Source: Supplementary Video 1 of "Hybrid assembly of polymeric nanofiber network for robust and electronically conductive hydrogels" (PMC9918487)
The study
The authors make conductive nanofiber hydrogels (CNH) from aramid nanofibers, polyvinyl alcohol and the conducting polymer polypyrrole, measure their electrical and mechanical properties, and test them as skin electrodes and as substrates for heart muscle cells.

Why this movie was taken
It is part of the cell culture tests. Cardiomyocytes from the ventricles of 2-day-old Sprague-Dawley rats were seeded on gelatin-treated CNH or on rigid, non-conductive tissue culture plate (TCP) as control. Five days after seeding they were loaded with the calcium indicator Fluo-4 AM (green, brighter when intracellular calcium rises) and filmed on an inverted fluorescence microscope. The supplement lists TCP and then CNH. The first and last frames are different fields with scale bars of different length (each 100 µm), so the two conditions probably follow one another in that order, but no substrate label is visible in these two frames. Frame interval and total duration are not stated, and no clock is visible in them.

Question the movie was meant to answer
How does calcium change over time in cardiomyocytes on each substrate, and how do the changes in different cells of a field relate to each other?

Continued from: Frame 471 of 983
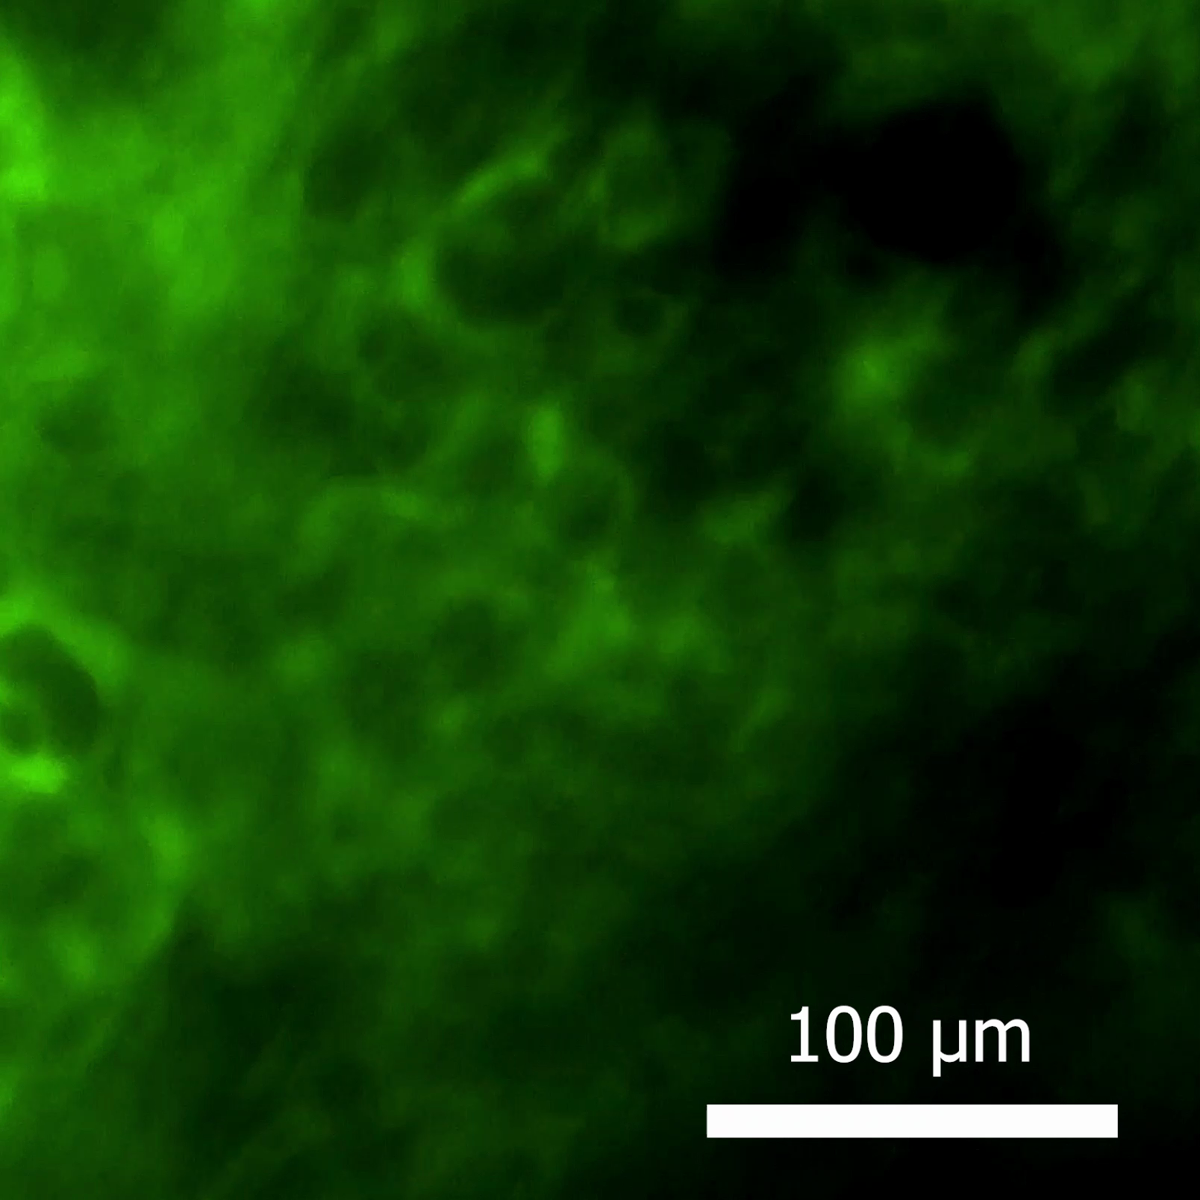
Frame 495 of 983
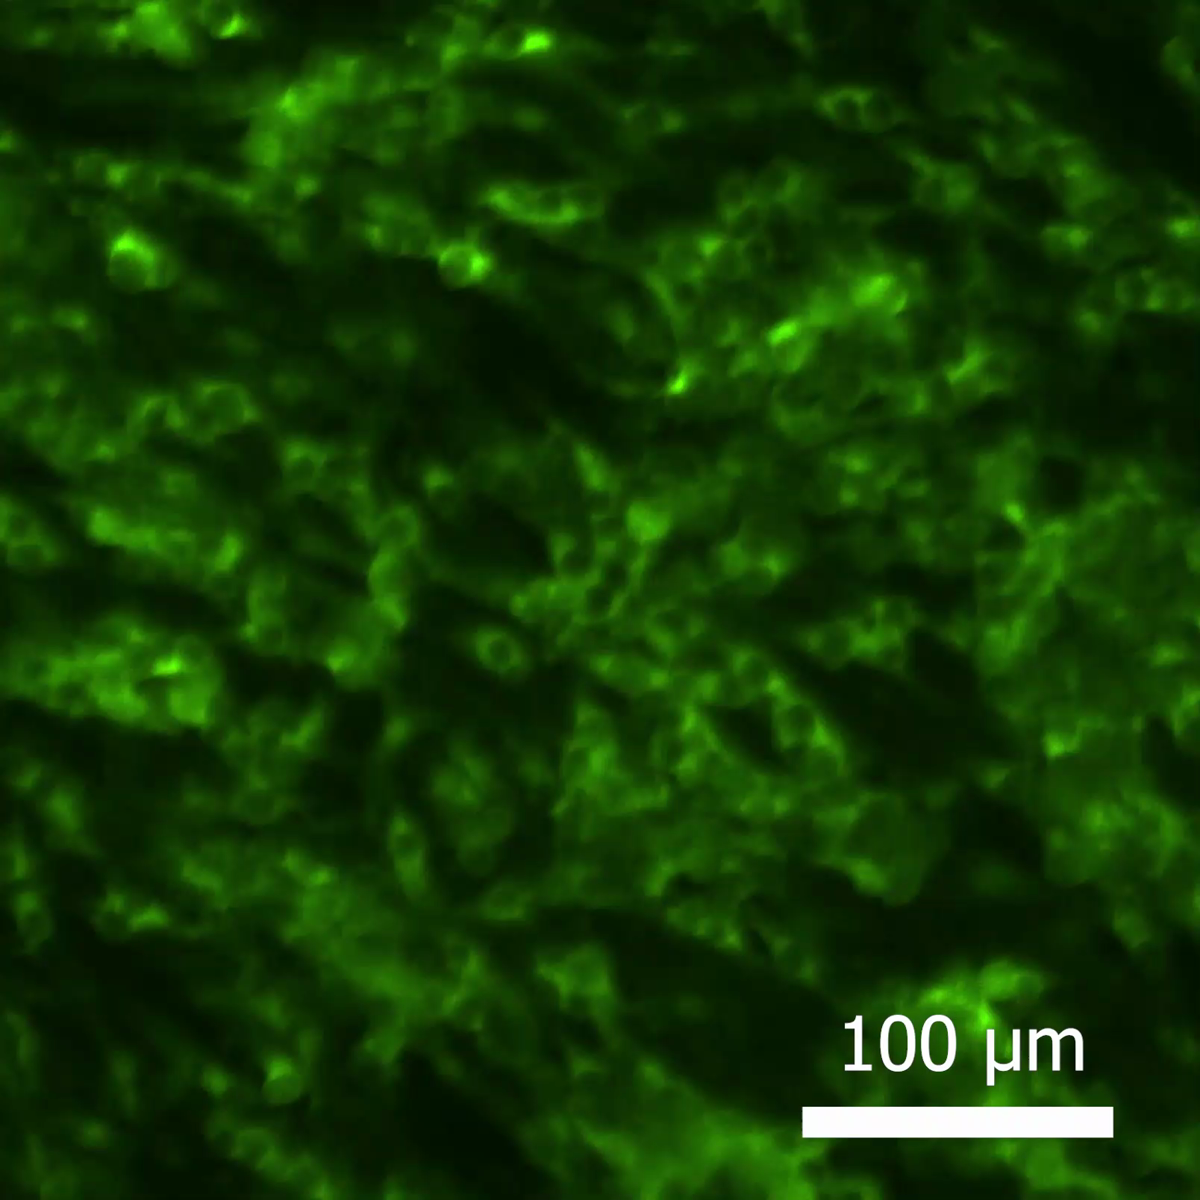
The myocytes now in view are growing on the conductive gel, as the movie's own caption, "Cells on CNHs", states just before they appear. The out-of-step patches seen so far therefore belong to the control plate and are the comparison for what follows.

On the gel, the cells form a crowded network of small clusters and strands, many running roughly in the same oblique direction. Cell-to-cell contact could provide routes for gap-junction current, though contact does not show that junctions work; touching cells on the plate kept separate rhythms. Fluo-4 outlines many rings about 10 to 15 µm wide, probably cytoplasm around a nucleus or small rounded cells. A few rounded cells are especially bright, which could mean high calcium, thickness or stress. Dark elongated areas may be gaps, poorly loaded cells or cells out of focus.

Because this is a new field, its brightness is a starting point, not yet a calcium response; synchrony must be judged from what follows.

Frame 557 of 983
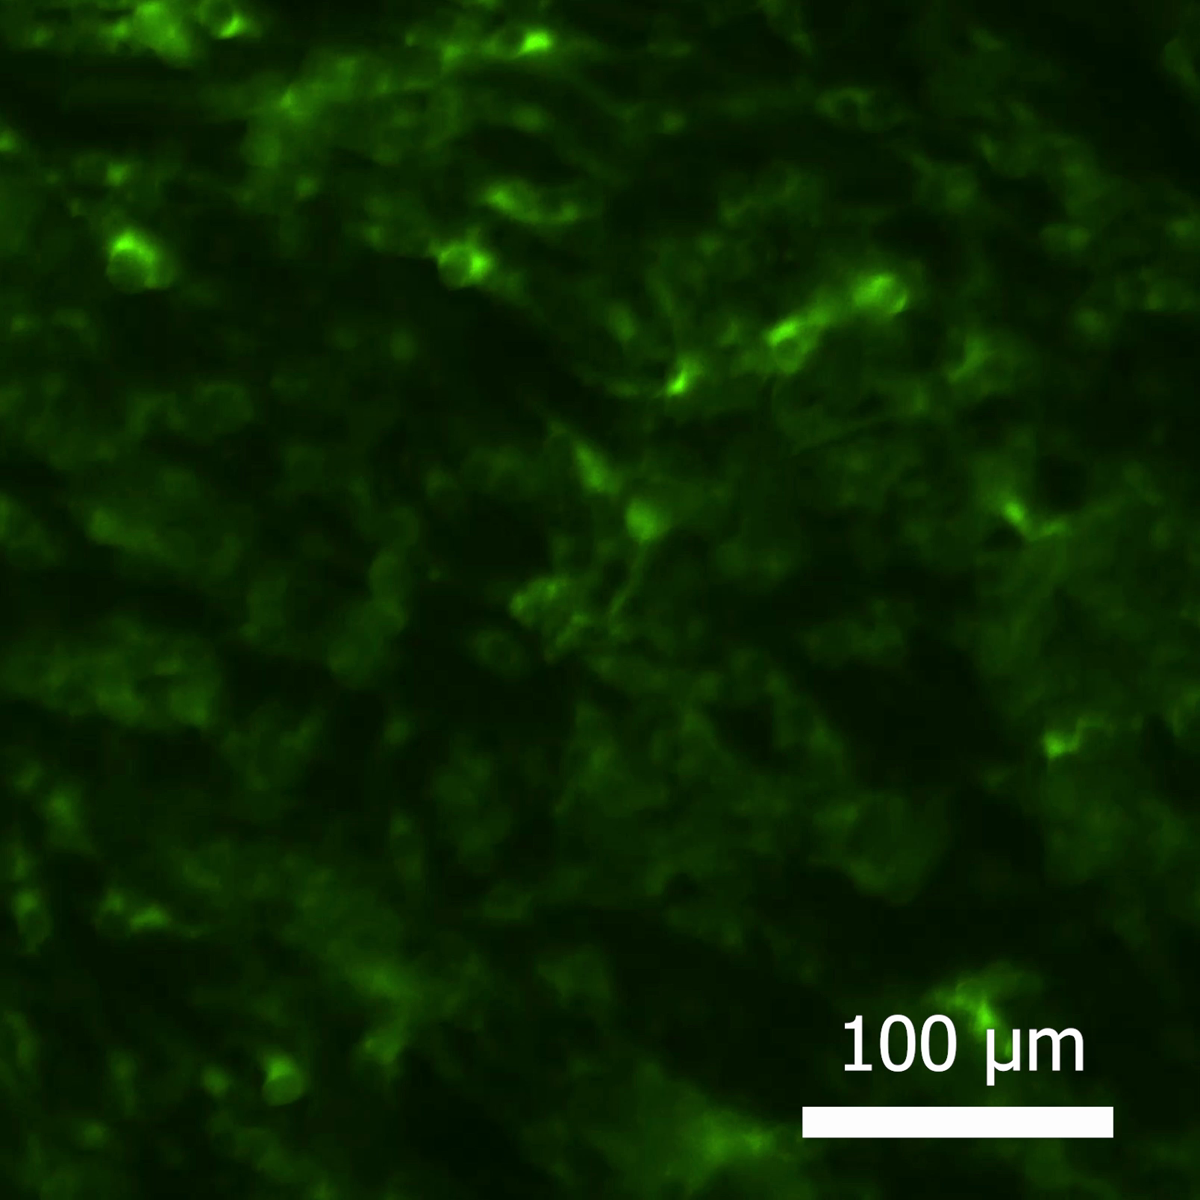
The myocytes on the gel appear to be clearing calcium together after a shared transient, unlike the separately flickering cells on the plate. Fluo-4 falls across most clusters and strands, steeply until about frame 516, then levels off at a dim baseline through frame 557. Such a fast-then-flat decay fits SERCA refilling the reticulum while the sodium-calcium exchanger expels the rest. I called the opening brightness only a starting point; it now looks like a moment near the peak or early decay of a beat.

Several rounded cells lose less than a tenth of their signal while neighbouring clusters lose half, which argues against dimmer illumination, uniform bleaching or a focus shift. They are probably non-myocytes such as fibroblasts, or injured cells with high calcium. A small cell with a thin process also stays brighter than its surroundings but dims by about a fifth, so it may take part weakly or simply lie in glow from beating neighbours.

Widely separated clusters fall over the same period, suggesting shared excitation, probably through gap junctions. The rise was not seen, so neither a wave's direction nor the gel's own contribution can be judged; another beat would confirm the rhythm.

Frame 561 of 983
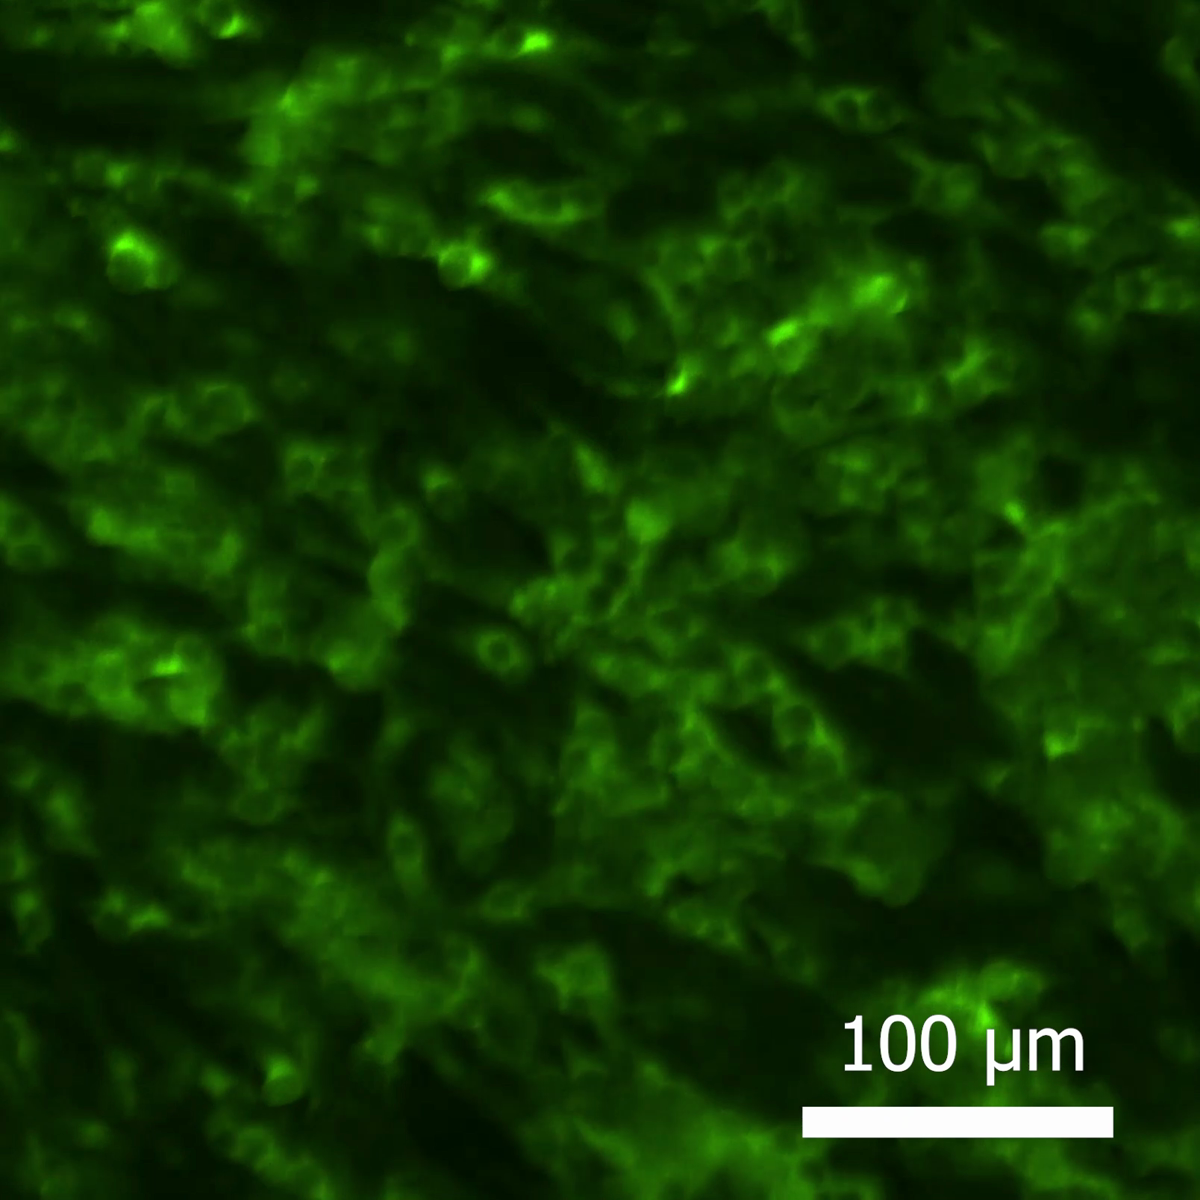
The myocytes on the gel fire a second shared calcium transient, and this time the upstroke is visible. Fluo-4 rises in clusters and strands across the whole field, is about halfway up at frame 559 and mostly up by frame 561, far faster than the preceding decay. This asymmetry is expected when L-type calcium entry triggers ryanodine-receptor release all at once, whereas pumps and exchangers clear calcium more slowly. It supports the earlier reading of the decay as the end of a beat.

The rise is not quite simultaneous. At frame 559 the side of the field with a broad, flat cluster has completed about two thirds of its rise, the opposite side only about two fifths, a lag of a little over one frame across nearly 400 µm. A wave of excitation spreading from that side through gap junctions would do this; slower rise kinetics or camera readout order could contribute to so short a lag. A common pacing stimulus is not excluded, but would not by itself favour one side. Most persistently bright rounded cells barely change, which argues against brighter illumination and fits non-beating cells.

Synchrony is now well supported, but the gel's causal role is not.

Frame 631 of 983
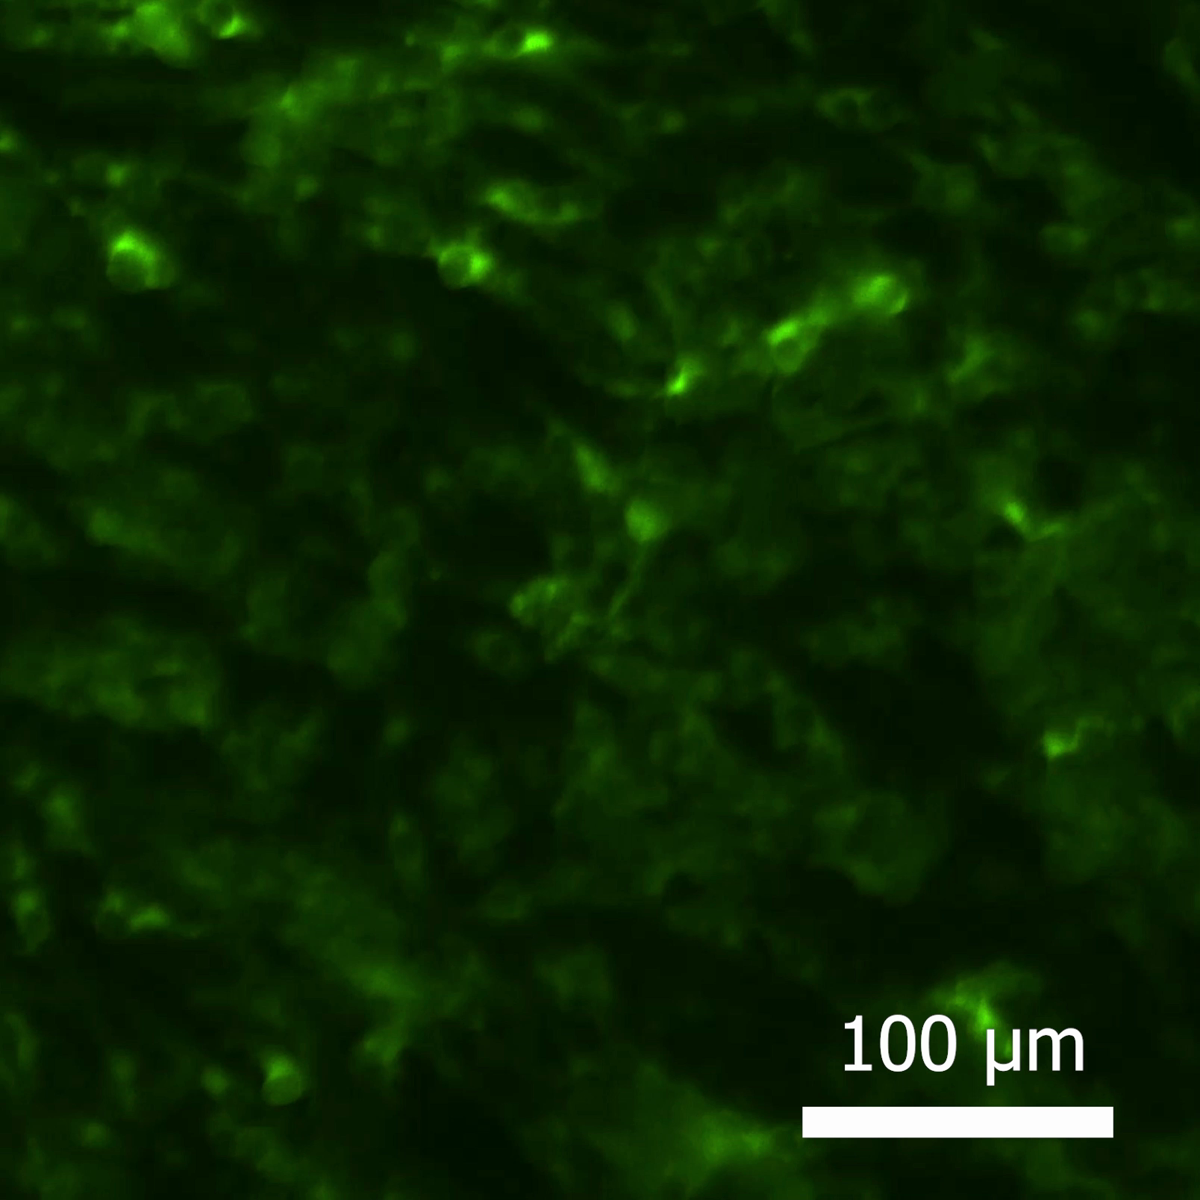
The myocytes on the gel clear calcium from their second shared transient and then rest. Fluo-4 falls in clusters and strands throughout the field, steeply until about frame 584, and is near baseline by frame 596, where it stays through frame 631. The return to a similar dim level suggests that pumps and exchangers remove about what each beat admits and releases, and argues against calcium overload. No cluster fires alone, and the side that rose first also falls first by about a frame, so coupling seems to hold through recovery as well.

No third shared upstroke develops by 631, and this slow decay would make a full beat hard to miss. The interval is therefore probably longer than 70 frames, but two transients cannot establish regularity.

Early in the decay, some rings beside the central gap become blurred patches and its edge changes shape, most strongly near frame 571, several frames after the calcium peak, probably because contracting tissue moves through focus. Persistently bright rounded cells change little, again fitting non-beating cells; the cell with a thin process dims by about a quarter, so it may be partly active or lit by its neighbours.

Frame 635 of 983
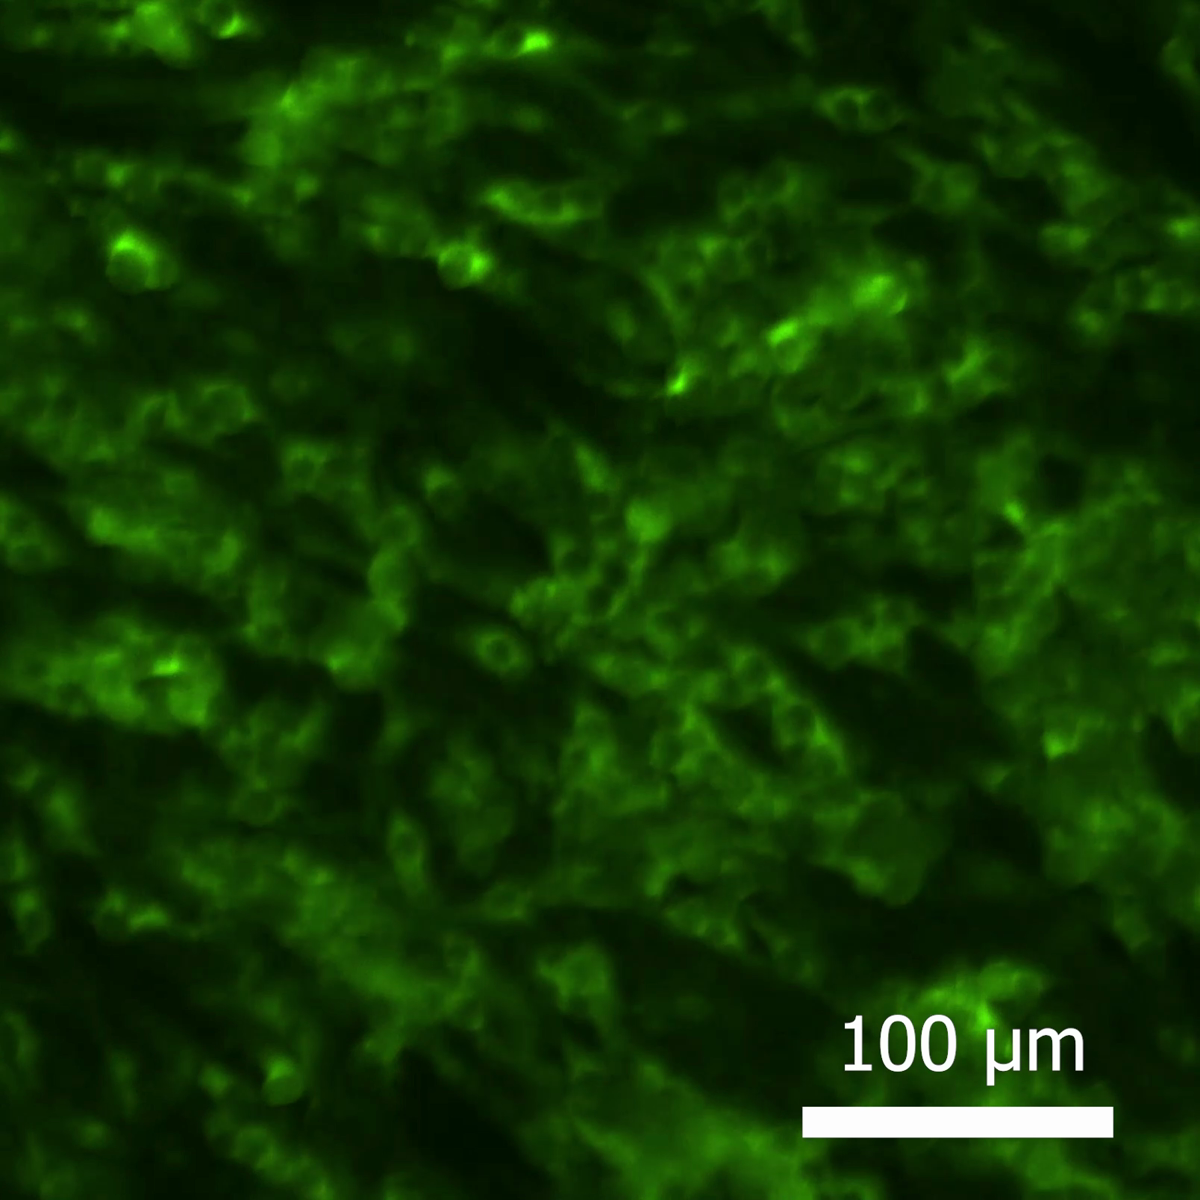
The myocytes on the gel fire a third shared calcium transient, so their activity now looks like repeated beating. Fluo-4 is already partway up at frame 633 and clearly higher by frame 635, again far faster than the decay. The second upstroke came about 74 frames earlier, and the steep phases of the first two decays ended about 68 frames apart, which suggests a fairly steady rhythm. Pacemaker-like cells in the culture could set it, though external pacing is still possible.

The same side leads again: by frame 633 the broad, flat cluster and its neighbours have completed about 70% of their rise, the opposite side about half. A repeated order makes a travelling wave more likely than chance, with its source on or beyond that side. A ring-shaped cell that looks isolated in a dark gap joins the beat, so it is probably coupled through thin or out-of-focus contacts. Its dimmer centre fits a nucleus surrounded by calcium-filled cytoplasm.

Rings and edges still keep nearly their resting places during this upstroke, as expected if contraction follows the calcium rise. The rounded bright cells again change little.

